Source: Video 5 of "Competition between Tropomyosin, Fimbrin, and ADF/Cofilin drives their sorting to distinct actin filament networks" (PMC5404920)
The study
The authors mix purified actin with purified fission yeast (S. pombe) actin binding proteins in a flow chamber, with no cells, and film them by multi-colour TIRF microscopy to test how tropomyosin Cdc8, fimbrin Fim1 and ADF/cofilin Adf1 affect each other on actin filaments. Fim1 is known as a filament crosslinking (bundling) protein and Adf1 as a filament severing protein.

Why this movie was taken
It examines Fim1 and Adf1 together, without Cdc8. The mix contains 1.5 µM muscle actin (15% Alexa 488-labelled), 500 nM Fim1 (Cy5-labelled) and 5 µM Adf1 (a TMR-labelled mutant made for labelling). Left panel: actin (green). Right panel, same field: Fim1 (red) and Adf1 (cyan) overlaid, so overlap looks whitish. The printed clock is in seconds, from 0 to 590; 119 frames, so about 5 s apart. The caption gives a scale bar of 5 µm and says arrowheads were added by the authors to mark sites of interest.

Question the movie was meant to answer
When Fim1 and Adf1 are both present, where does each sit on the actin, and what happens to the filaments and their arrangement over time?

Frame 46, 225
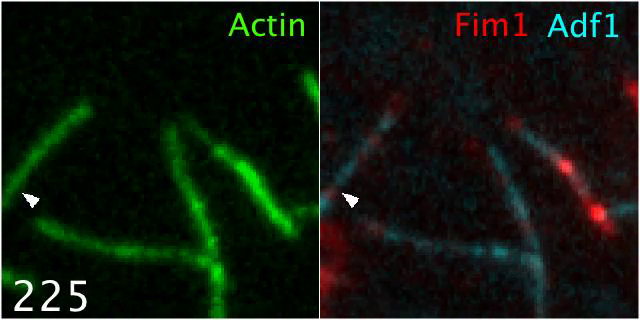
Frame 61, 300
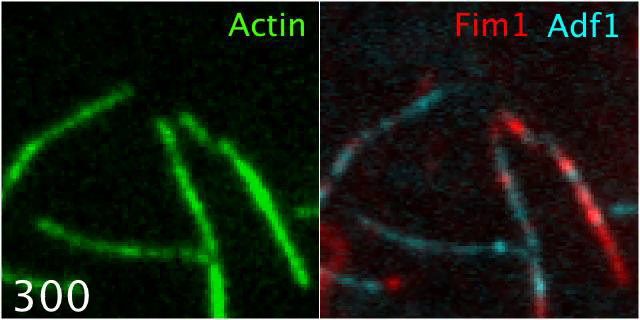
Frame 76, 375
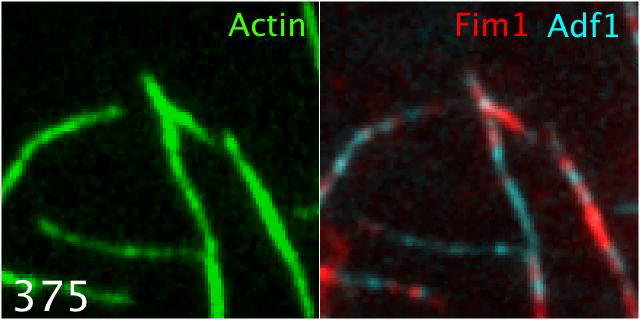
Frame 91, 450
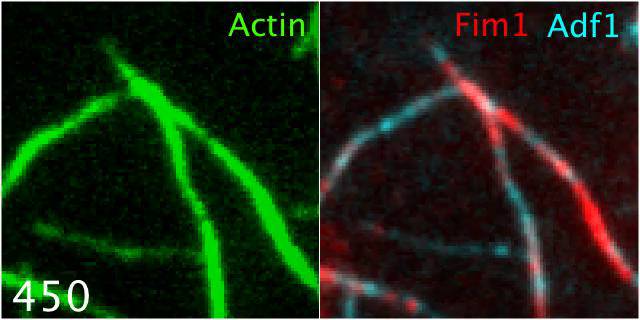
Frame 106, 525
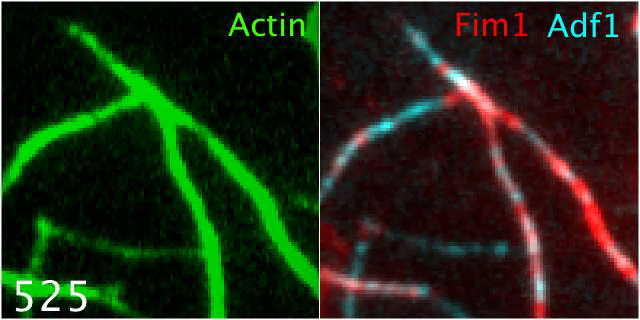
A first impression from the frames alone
A growing filament tip stops at the central arm for minutes, then emerges on the far side. Seen: this filament's arm-facing end lengthens until it reaches the central filament near 185 s. No extension is visible beyond the arm at 200-525 s, yet by 570-590 s a thin continuation appears across it. Free tips elsewhere keep growing throughout. Inference: the barbed end may have been blocked at the junction, repeatedly trimmed by Adf1, or redirected down the arm. Redirection would also explain why actin below the contact brightens from about 260 s. A crosslinked junction that pauses or steers a growing barbed end would be a local control on network shape that the background does not describe.

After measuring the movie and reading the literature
Growing actin tip turns along neighbour, not stopped
In one event in one movie, a growing actin filament that seemed to stop for minutes against a neighbour had bent down along it within about 30 seconds of arriving, and minutes later a short filament end of unknown origin appeared on the far side of the same crossing.

What could not be tested comes first. There is no movie of this geometry without Fim1, no second actin colour, and no view of single filaments inside the bright arm. What follows is one filament at one contact, and its cause is inferred.

A thin Adf1-coated filament grows sideways until its tip meets a central actin arm. The first reader saw nothing beyond the arm for over five minutes, then a new piece on the far side, and asked whether the junction blocks, trims or steers growing ends. In this event the pixels favour steering.

The tip advances about 3.8 px per frame, like the arm's own tip at 3.5, and reaches the arm by 185-205 s. From 215 s the filament bends down along the arm. Actin just below the contact rises from 1142±122 to 1874±165 while actin further down stays flat. At 225-245 s an end leans off the right side of the arm, about 25 px below the contact, which is why a straight-across look misses it. At 250 s it is gone, the lower arm has brightened in a step and Fim1 there has risen from 60 to 796. I infer zippering by Fim1.

Several measurements do not help. The added actin's lower edge stalls for four frames instead of moving at tip speed. Actin above the contact rises as well, as the cut arm rejoins. Brightness beside the arm rises on both sides, so the leaning tip rests on images. The last step reaches further than growth predicts, so another filament may share in it. Elsewhere in this movie a vertical filament shows no extension past its contact for about 55 s before appearing beyond it, so short delays at contacts remain possible.

The late piece is separate. A stub clear by 560 s lengthens over a few frames, then barely moves. The thin filament's middle does not slide. Figure 7B's last panel shows the piece longer and the thin filament broken. A cut at the bend with regrowth fits, and so does another end leaving the arm; the movie cannot separate them.

In the other movies, one marked end in Video 3 follows a bundle and one tip in Video 6 crosses within seconds. Neither was a systematic count.

The paper reports cut filaments joining bundles and new ends from cuts, and zippering of filaments that meet at an angle is known for fascin. What is new is only the detail of one event, so I score it low.

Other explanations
Held at the junction for minutes by block or cap: about 7%. Against: end seen below and right of the arm at 225-245 s. For: the lower edge stalls at f45-49, and the lower-left vertical filament shows no extension past its contact from about f102 to f113, so short delays at contacts are not excluded.
Repeatedly trimmed by Adf1: about 4%. No loss-and-regrowth cycle is seen at 205-250 s.
Added actin below the contact is another filament's: about 10% at f44-50 (it starts at the contact; y 292-312 flat), and quite possible as part of the f51 step and later upward fronts.
Late far-side piece, other sources: another filament's end leaving the arm near the contact, about 40% (the arm by then holds several filaments); the redirected end peeling off, about 15% (quick appearance then near-stall, but Fig 7B shows it longer); whole-filament sliding, about 5%. Speckles over x 75-175 move 1-2 px at most (actin), though the left end shifts at f112-115 and the Adf1 match falls to 0.60.
The vertical filament and the far-side stub both appear at f113-114, so one jolt to the thin filament could have exposed both; not tested.
Focus, drift, splicing: under 2%. Focus varies (for example f52-60), but neighbours stay in place.

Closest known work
PMC9479110 (opened; nearest for the mechanism): filaments that meet at an angle align over short stretches and bundle by zippering; long filaments do so from wide angles (mean 65.5 degrees). Differs: fascin, preassembled phalloidin-labelled filaments in that assay, no cofilin.
PMC5404920 (source, opened): Fim1 bundling with growing barbed ends, Adf1 cuts that make new ends which join bundles. Differs: this tip's turn and the late far-side end are not described in the passages read.
PMC6557641 (opened): Fim1 two-filament bundles with Cdc8 and Ain1; no Adf1 and no tip-at-junction analysis in the passages read.
PMC9478642 (abstract opening only): T-plastin crosslinks in both directions.
Left as new: only the details of this one event. No paper on minutes-long tip arrest at a filament crossing turned up.

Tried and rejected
A steady downward front at free-tip speed: suggested by the first kymograph, but rows y 268-280 step together and the edge then stalls (1.2 px/frame); dropped. Side-band brightness as proof of a right-side tip: dropped, because the left band rises too. Sliding of the whole filament: not supported by speckle matching, which covers only x 75-175 and is uninformative for Adf1 at f40-50 (0.32). A rule that tips never cross: rejected by 1 tip in Video 6. A rule that contacts never delay a tip: not claimed, given the vertical filament. A second delayed emergence at the upper junction: hinted only in Fig 7B, not resolved in the movie. A check failed on a missing module and was redone as a check.

